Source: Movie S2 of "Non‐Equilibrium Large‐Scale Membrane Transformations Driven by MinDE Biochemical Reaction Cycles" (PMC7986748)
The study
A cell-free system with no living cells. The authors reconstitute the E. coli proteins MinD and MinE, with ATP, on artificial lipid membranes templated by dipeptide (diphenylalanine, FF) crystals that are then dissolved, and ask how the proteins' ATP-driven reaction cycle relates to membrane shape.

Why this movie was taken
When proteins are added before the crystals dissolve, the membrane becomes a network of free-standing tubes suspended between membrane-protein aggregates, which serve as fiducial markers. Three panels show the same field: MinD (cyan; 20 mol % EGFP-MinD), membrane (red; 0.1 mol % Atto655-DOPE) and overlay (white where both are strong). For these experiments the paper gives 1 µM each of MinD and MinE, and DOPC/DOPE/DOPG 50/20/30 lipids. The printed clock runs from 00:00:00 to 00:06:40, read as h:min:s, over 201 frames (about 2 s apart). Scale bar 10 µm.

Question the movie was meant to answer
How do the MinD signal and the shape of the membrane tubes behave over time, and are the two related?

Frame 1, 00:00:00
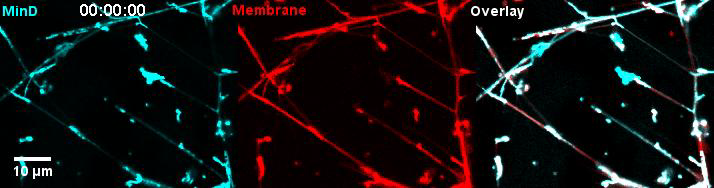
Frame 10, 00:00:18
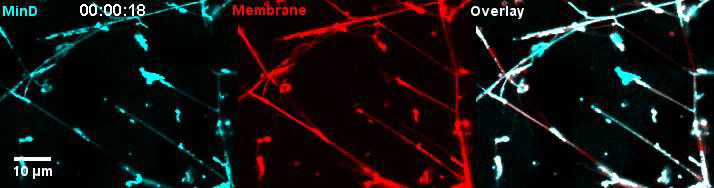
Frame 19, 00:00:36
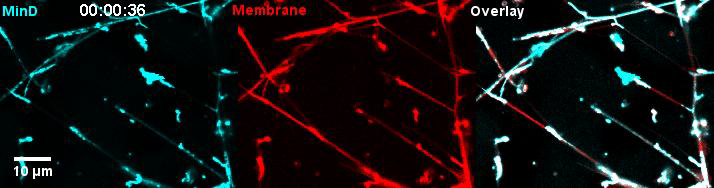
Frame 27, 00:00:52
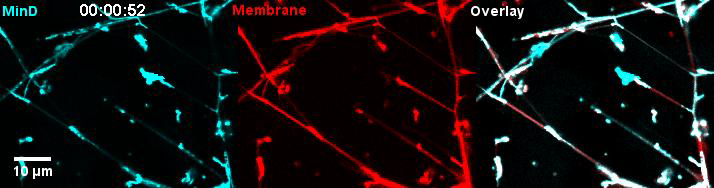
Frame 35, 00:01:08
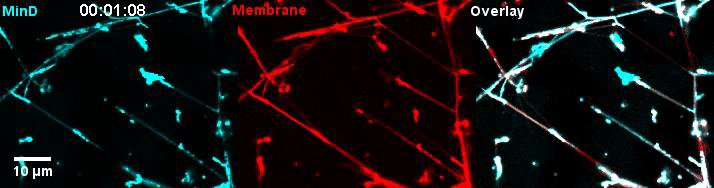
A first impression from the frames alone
A tug of war between two antiphase stretches shuttles an aggregate and changes tube length by roughly a tenth or more. Seen: the aggregate slides up to 2 µm away from the junction while the near stretch holds MinD and the far one is bare, then slides back when the states swap, for about seven cycles. The near stretch is only about 14 µm long by the scale bar, so its length changes by roughly 10-14%. Established: a lipid bilayer ruptures after a few per cent of area stretch, so elastic stretching cannot explain this. Inference: the tube must narrow, or lipid must flow in and out of it from the aggregate, the junction or the other stretch. The steady speed, with no plateau before each reversal, suggests that the motion is limited by drag or lipid flow and never reaches mechanical equilibrium.

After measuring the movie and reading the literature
Clump shuttles between alternately protein-coated membrane tubes
On one membrane tube, a clump slides back and forth by up to about 2 µm every 57 seconds, away from whichever side has just been coated by the bacterial protein MinD; the paper already plots the length change of one side, but not that the other side is coated in alternation and shortens as its neighbour lengthens.

The movie shows suspended lipid tubes carrying MinDE oscillations. On one long tube, an aggregate sits between a near stretch ending at the left junction and a far stretch ending at a lower-right node. What follows rests on that single tube. No ATP, MinE, cutting or bleaching control exists, so cause is inferred from timing.

The motion is real. In seven of seven cycles, 57 s apart, the near stretch lengthens and shortens by 1.3-2.2 µm, 10-18%, while its anchor, the far node and isolated aggregates stay within 0.1 µm SD. MinD on the two stretches alternates (r = -0.93). The aggregate moves away from the newly coated side 4-10 s after the MinD change in seven of seven cycles, and the far stretch shortens by 0.7-1.75 µm as the near one lengthens, though two of three edge settings measured that poorly.

One detail is wrong: the speed is not steady. It peaks at 80-114 nm/s after each switch and decays, and early low turns are nearly flat. A relaxation of 8-9 s describes it. Rough arithmetic makes water drag too small to be the cause; that is inference.

Who pulls is undecided. Near MinD alone, far MinD alone and both predict held-out frames almost equally (0.90, 0.87, 0.91). A third faint tether exists, but its MinD fails as sole driver (test -0.04).

How length is supplied is half answered. Markers on the far stretch move by graded amounts in all seven cycles, from full movement at the aggregate to about 0.45 midway, as spread strain predicts, with poor signal near the node. Near-stretch membrane signal per length falls as it lengthens in seven of seven cycles, less than fixed lipid would require, but the two panels disagree on how much. Compressed, rescaled video cannot divide narrowing from lipid supply.

The core is published. The paper reports stretching up to 20% after MinD binding and names thinning or lipid extraction (Fig. S2). Its Fig. 1c/S3 trace matches this stretch at seven of seven maxima with a fixed offset, although the valleys match poorly, and Fig. S1 seems to show this field. I did not find the far stretch or its alternation there. No repeat was measured: none of two other tubes, and Movie S1 could not be measured.

Verdict: a clean motion, mainly already reported; the two-stretch reading is a small, unsettled addition.

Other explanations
(1) Drift or focus: references move <0.1 µm SD. <2%. (2) Third tether as driver: a faint tube to the aggregate exists with its own MinD cycle. Zero-lag correlation with position is -0.15 background-subtracted or -0.43 raw. For it: with free lag it reaches r = 0.88 at 18 s and -0.90 at -10 s, as any signal of equal period can. Against: relaxation driven by it scores 0.52 in training and -0.04 in test, and adding it to near+far does not help (0.911 to 0.909). Sole driver about 5%; modulation possible. (3) Only one stretch active, the other passive: fits almost as well. About 40%; not separable here. (4) Movement recruits MinD: movement trails MinD in 7/7 cycles. About 5% as prime cause; feedback not excluded. (5) Slack tube straightening: sideways shifts only 0.03-0.14 µm. <3%. (6) Constant-speed, never-balanced motion: constant speed contradicted, lag supported.

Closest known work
PMC7986748 (opened; nearest): very probably the same tube, same cyclic length change, same two supply explanations. Left as new: the second stretch in antiphase, its opposite length change, graded marker movement and the 4-10 s lag. PMC6823393 (opened, passages): MinDE made inside liposomes, reversible elongation as MinD binds, with phase-shifted elongation; no tubes or nodes. PMC4956757 (opened, passages): diameter and stiffness of I-BAR coated tubes; no cyclic binding. PMC3211838 and PMC5576516 (seen in search only, not opened): nanotube size at junctions; protein scaffold as friction barrier on pulled tubes.

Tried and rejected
Went against or undecided: 2 of 3 threshold choices for far length gave weak anticorrelation. Held-out test did not favour two active stretches. Membrane-signal slopes disagree between panels. Membrane-signal control: red falls with MinD on the near and upper-right tubes (overlay -8 and -11%) and the dim top tube, rises on the mid, right and bottom-right tubes, flat on the top-left; so the fall is not general bleed-through, but focus, quenching and compression remain. Far-stretch membrane signal is swamped by slow jumps. Top-left tube: sides in phase, r = +0.84, node moves <1 µm and drifts; upper-right tube tracking noisy: 0 of 2 repeats. Movie S1 length measurement failed. One marker window on the saturated aggregate gave an outlying gain of 0.20 in the overlay. Trail tracking by cross-correlation jumped between speckles and was replaced by the gain scan. A check row A clips and was not used.

